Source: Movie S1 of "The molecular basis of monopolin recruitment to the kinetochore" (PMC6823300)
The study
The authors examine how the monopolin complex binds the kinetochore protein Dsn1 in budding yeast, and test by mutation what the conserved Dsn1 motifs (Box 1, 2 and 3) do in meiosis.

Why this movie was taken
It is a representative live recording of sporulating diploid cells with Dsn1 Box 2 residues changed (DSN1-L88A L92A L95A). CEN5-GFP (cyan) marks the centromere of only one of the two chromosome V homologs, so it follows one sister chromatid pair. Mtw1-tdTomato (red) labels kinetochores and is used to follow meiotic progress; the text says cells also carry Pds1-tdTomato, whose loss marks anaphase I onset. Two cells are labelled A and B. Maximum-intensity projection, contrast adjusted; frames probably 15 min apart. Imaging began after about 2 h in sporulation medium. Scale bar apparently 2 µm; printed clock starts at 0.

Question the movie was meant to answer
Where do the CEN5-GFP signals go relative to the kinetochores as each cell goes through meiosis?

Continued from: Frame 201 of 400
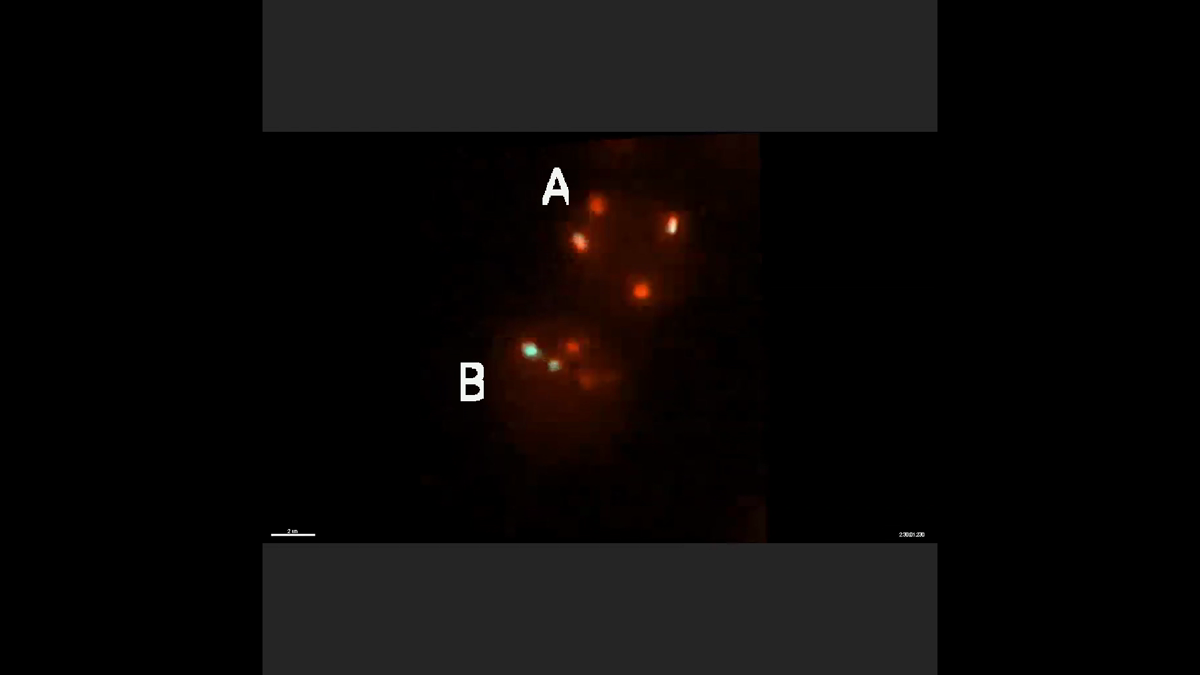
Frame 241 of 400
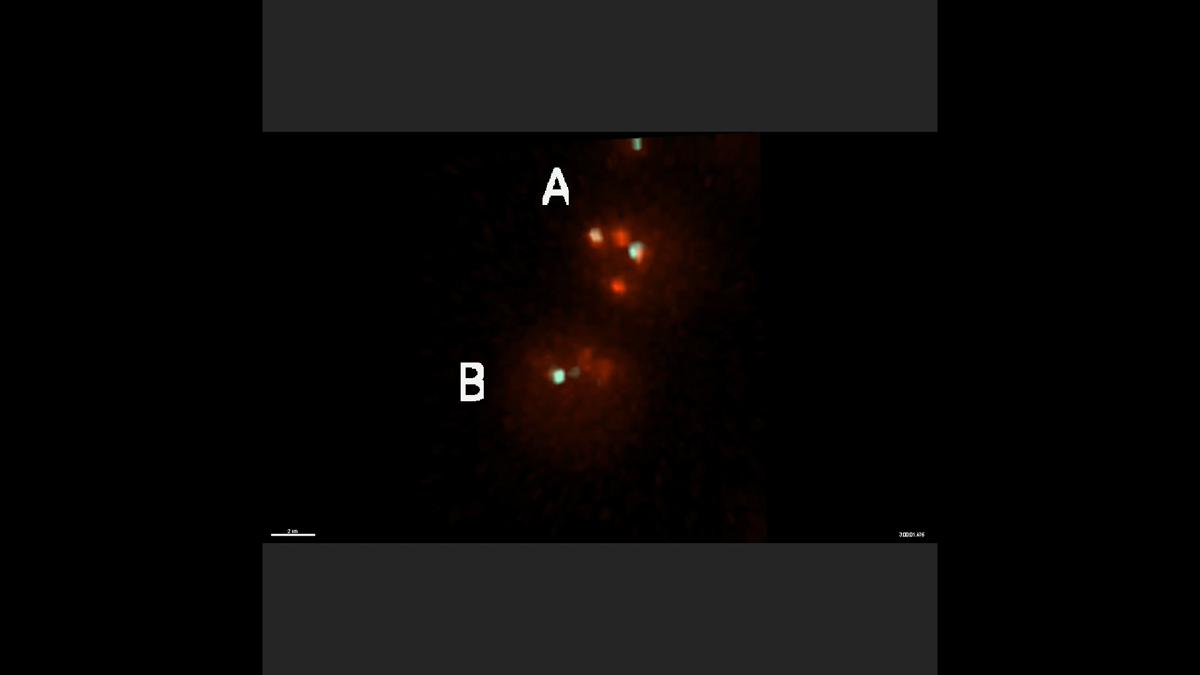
Cell A is now gathering its four chromosome sets after meiosis II, as B did earlier. Its tagged sister centromeres have closed steadily from just over 4 to about 2 µm apart, while the untagged clusters went from about 4.4 to 2.3 µm mostly in the second half of the interval. Loss of the long meiosis II spindles and drawing together of nuclei for spore packaging probably explain this, though projection may contribute. The spread between neighbouring clusters has also reversed, so my reading of nuclear lobes settling apart was premature. CEN5-GFP still marks two separate clusters: the sets have moved closer without sisters rejoining.

Cell B's tagged sisters remain on distinct neighbours, now about 0.7 µm apart. One sister's GFP brightened and then dimmed again, supporting focal depth rather than loss. The untagged Mtw1 clusters have become faint and diffuse within a cell-wide haze; bleaching, defocus or reduced kinetochore Mtw1 could each cause this.

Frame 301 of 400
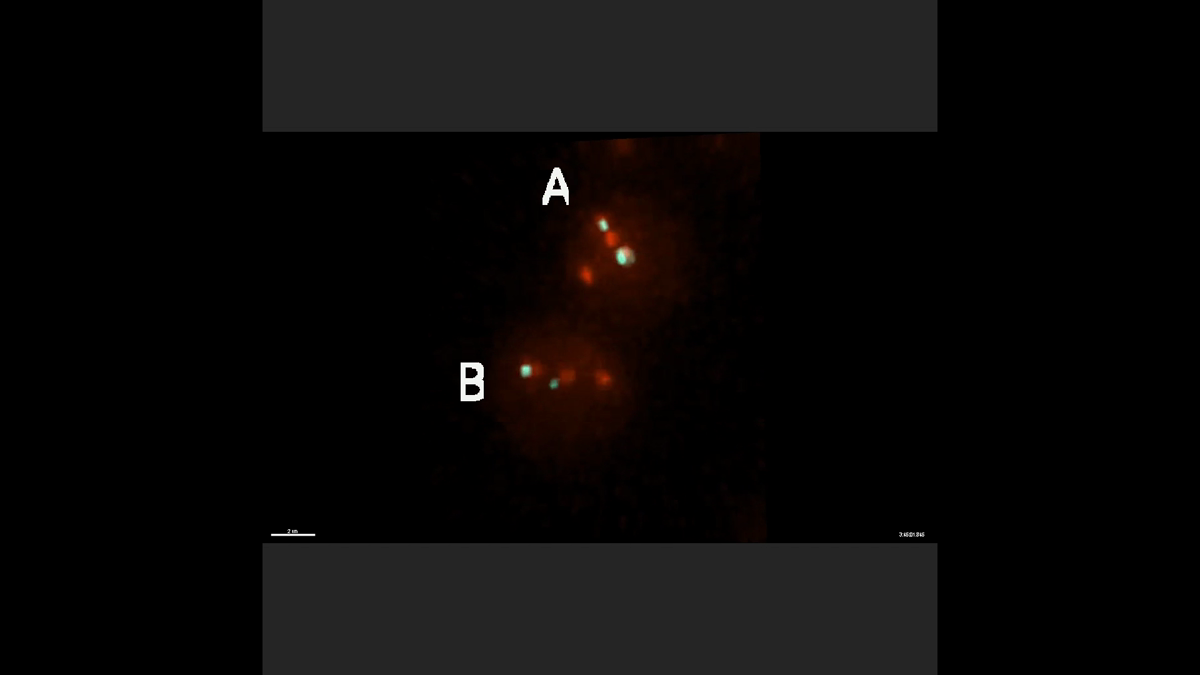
Both cells remain after meiosis II: over these 45 minutes they rearrange the four chromosome sets they already have, with no further division. Cell A's sets settle slowly. Its tagged sister centromeres move only from about 2 to 1.7 µm apart and its untagged clusters from about 2.2 to 2 µm, so the earlier rapid gathering has nearly stopped. CEN5-GFP stays with the same two Mtw1 clusters, as expected once no spindle is pulling and nuclei are probably being enclosed by spore membranes, which are unlabelled here.

Cell B's sets are still mobile. Its tagged sisters separate from about 0.7 to 2 µm over half an hour, then close to about 1.4 µm; this reversal fits nuclear jostling or rotation better than renewed segregation. The weaker GFP focus persists throughout. Some of B's untagged Mtw1 has become more compact again, so defocus now explains its earlier fading better than lasting loss from kinetochores. B's fourth Mtw1 cluster is not clearly resolved, probably because of overlap.

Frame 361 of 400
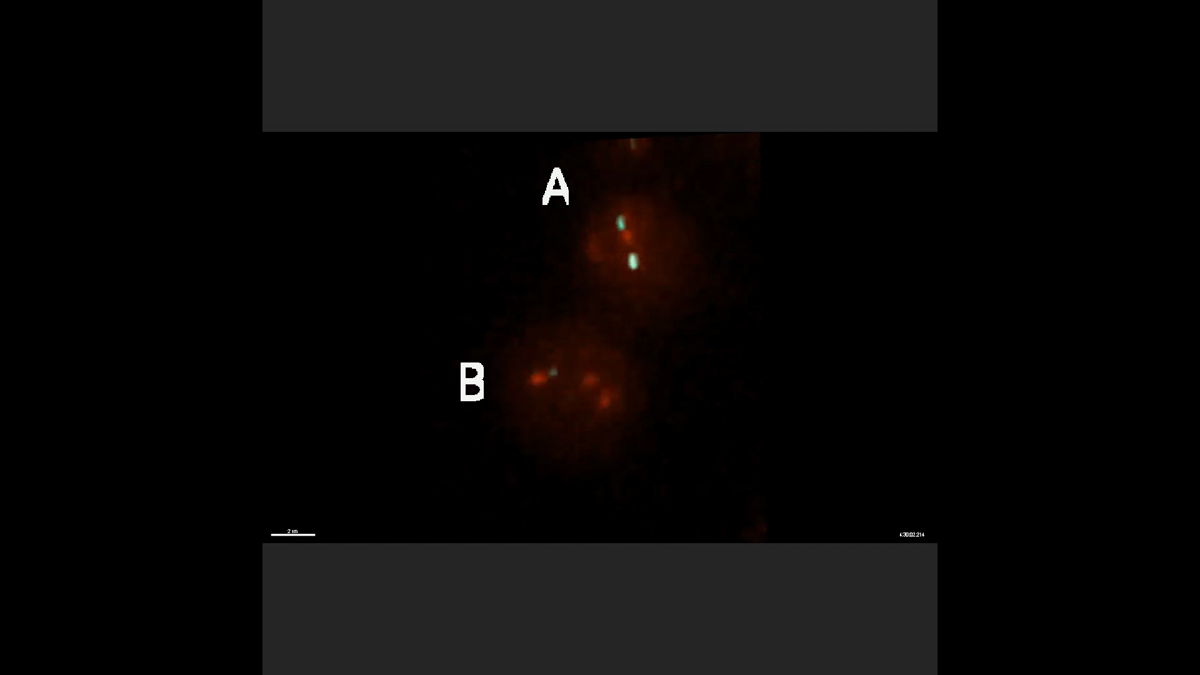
Both cells are still in the post-meiotic phase, holding the chromosome sets they have already separated, with no sign of another division over 45 minutes. In cell A the tagged sister centromeres drift to about 2.2 µm apart and return to about 1.8 µm, net unchanged, as expected of nuclei with no spindle pulling them. One untagged Mtw1 cluster fades progressively from a compact spot to a diffuse patch while its neighbour stays visible. Uniform bleaching would not be so selective, so that nucleus has probably moved in depth, though local loss of kinetochore Mtw1 is possible.

Cell B has kept only one visible CEN5-GFP focus since soon after the last note, beside one Mtw1 cluster, and that focus is now dim too. The second sister was seen separate earlier, so it is more likely hidden by depth or overlap than lost. The remaining focus lies about 0.8 µm from the nearest Mtw1 centre, perhaps because its own kinetochore is too faint to see. B's arrangement therefore adds nothing about which division parted its sisters.

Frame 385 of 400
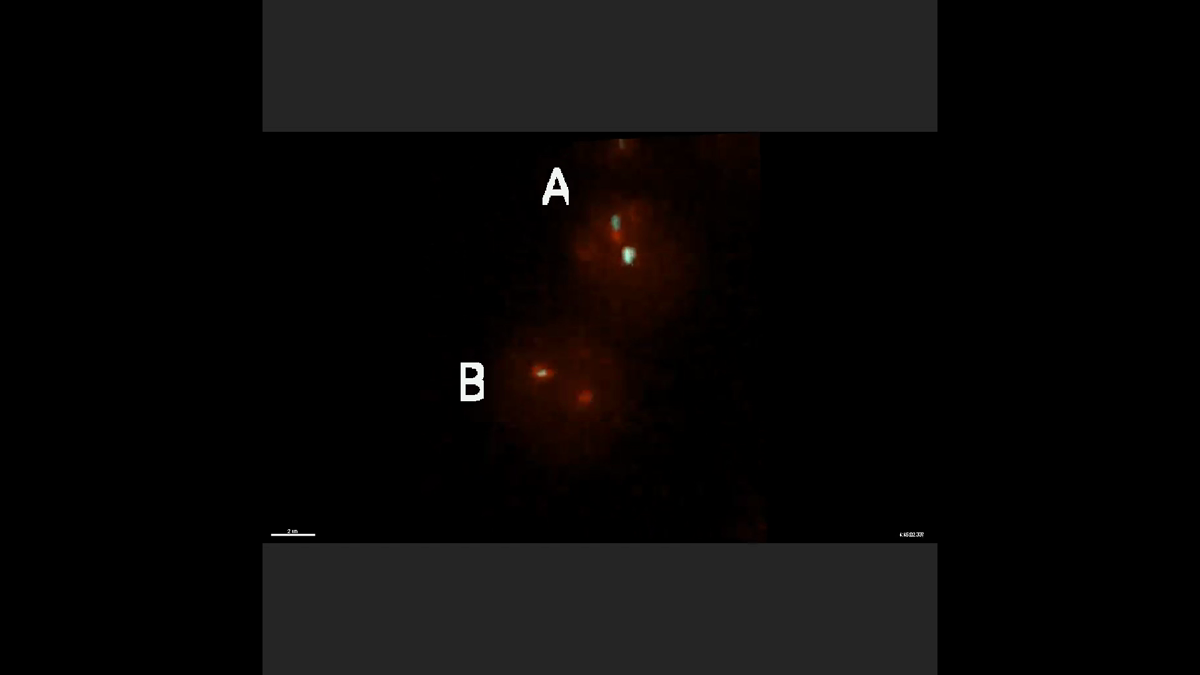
Both cells remain in the post-meiotic phase; their separated chromosome sets shift a little over this 15-minute step, with no new division. In cell A the tagged sister centromeres draw slightly closer, from about 1.8 to 1.6 µm, but stay distinct, so the outcome of its meiosis II is unchanged. One sister's GFP has dimmed while the other stays bright, which suggests movement in depth more than general bleaching. The untagged Mtw1 patch that faded earlier is still faint.

Cell B's visible CEN5-GFP focus has brightened again and now lies within an elongated Mtw1 cluster rather than about 0.8 µm from its centre. That favours movement in depth over loss of the tag. Mtw1 extends on both sides of the focus, so two nuclei may overlap here, possibly hiding the second sister. Only two Mtw1 clusters are now clear, about 2.2 µm apart; the others are probably overlapped, out of focus or weaker, as nuclei shift during presumed spore packaging.

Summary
In normal meiosis I, monopolin bound to Dsn1 clamps sister kinetochores so they move together. Cohesin kept at centromeres then holds the sisters until meiosis II pulls them apart. Both cells began with one kinetochore mass.

Cell B was in anaphase I by 0:15, its kinetochores nearly 6 µm apart in two clusters that each carried a CEN5-GFP focus. The nuclear tdTomato haze was gone, as expected if Pds1 is destroyed. The clusters drew together by 0:30, probably as the spindle broke down. By 0:45 there were four, two carrying CEN5-GFP, and by 1:00 they had spread over 5 µm.

Cell A followed more slowly. It was in anaphase I at 1:00 with CEN5-GFP at one pole, and re-forming spindles probably stretched its untagged set at 1:30. Its tagged sisters parted by 2:00 and were nearly 5 µm apart at 2:15.

Both cells later gathered their chromosome sets, probably for spore packaging. Neither divided again by 4:45, when some Mtw1 clusters were faint or unresolved.

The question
The two cells give different answers. In A, CEN5-GFP stayed with one kinetochore cluster through meiosis I (frames 81, 101 and 121). It became two foci at meiosis II (frame 161), which went to opposite sides (frame 181). Its sisters co-segregated in meiosis I.

In B, each anaphase I cluster held a compact CEN5-GFP focus (frame 21), so the sisters most likely went to opposite poles in meiosis I. The legend of Movie S1 scores the cells in the same way: A to the same pole, B to opposite poles. The weak point is frame 41, where only one cluster was clearly tagged; the second sister may have been out of focus or drawn back. Two clusters were tagged again at frame 61.

Monopolin therefore probably clamped A's pair and failed on B's, as expected of a partial defect. However, mutant sisters can also travel together by chance, and two cells cannot give a failure rate.

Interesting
First, B took about 45 min from anaphase I to elongated anaphase II (0:15 to 1:00), A about 75 min (1:00 to 2:15). This may reflect different speeds of APC/C reactivation or spindle reassembly. I am fairly sure of the difference, less so of its size given 15-min sampling. Faster imaging of many mutant and wild-type cells with a spindle marker would test it.

Second, the separated chromosome sets drew together after meiosis II, in A from about 4.4 to 2.3 µm (2:30–3:00). Spindle breakdown and spore-membrane closure could cause this. The gathering is fairly certain, the cause a guess. Spindle and prospore-membrane markers, or a mutant blocked in membrane formation, would test it.

Third, B's sisters were nearly 6 µm apart in anaphase I. When only the clamp is lost, protected cohesin usually keeps split CEN5 foci within 2 µm (PMC6547162), so cohesin may also have failed at this centromere, or its chromatin stretched and recoiled by 0:30. Confidence is low, because it rests on one time point. Labelled Rec8 cohesin, imaged faster with unprojected stacks, would separate these.

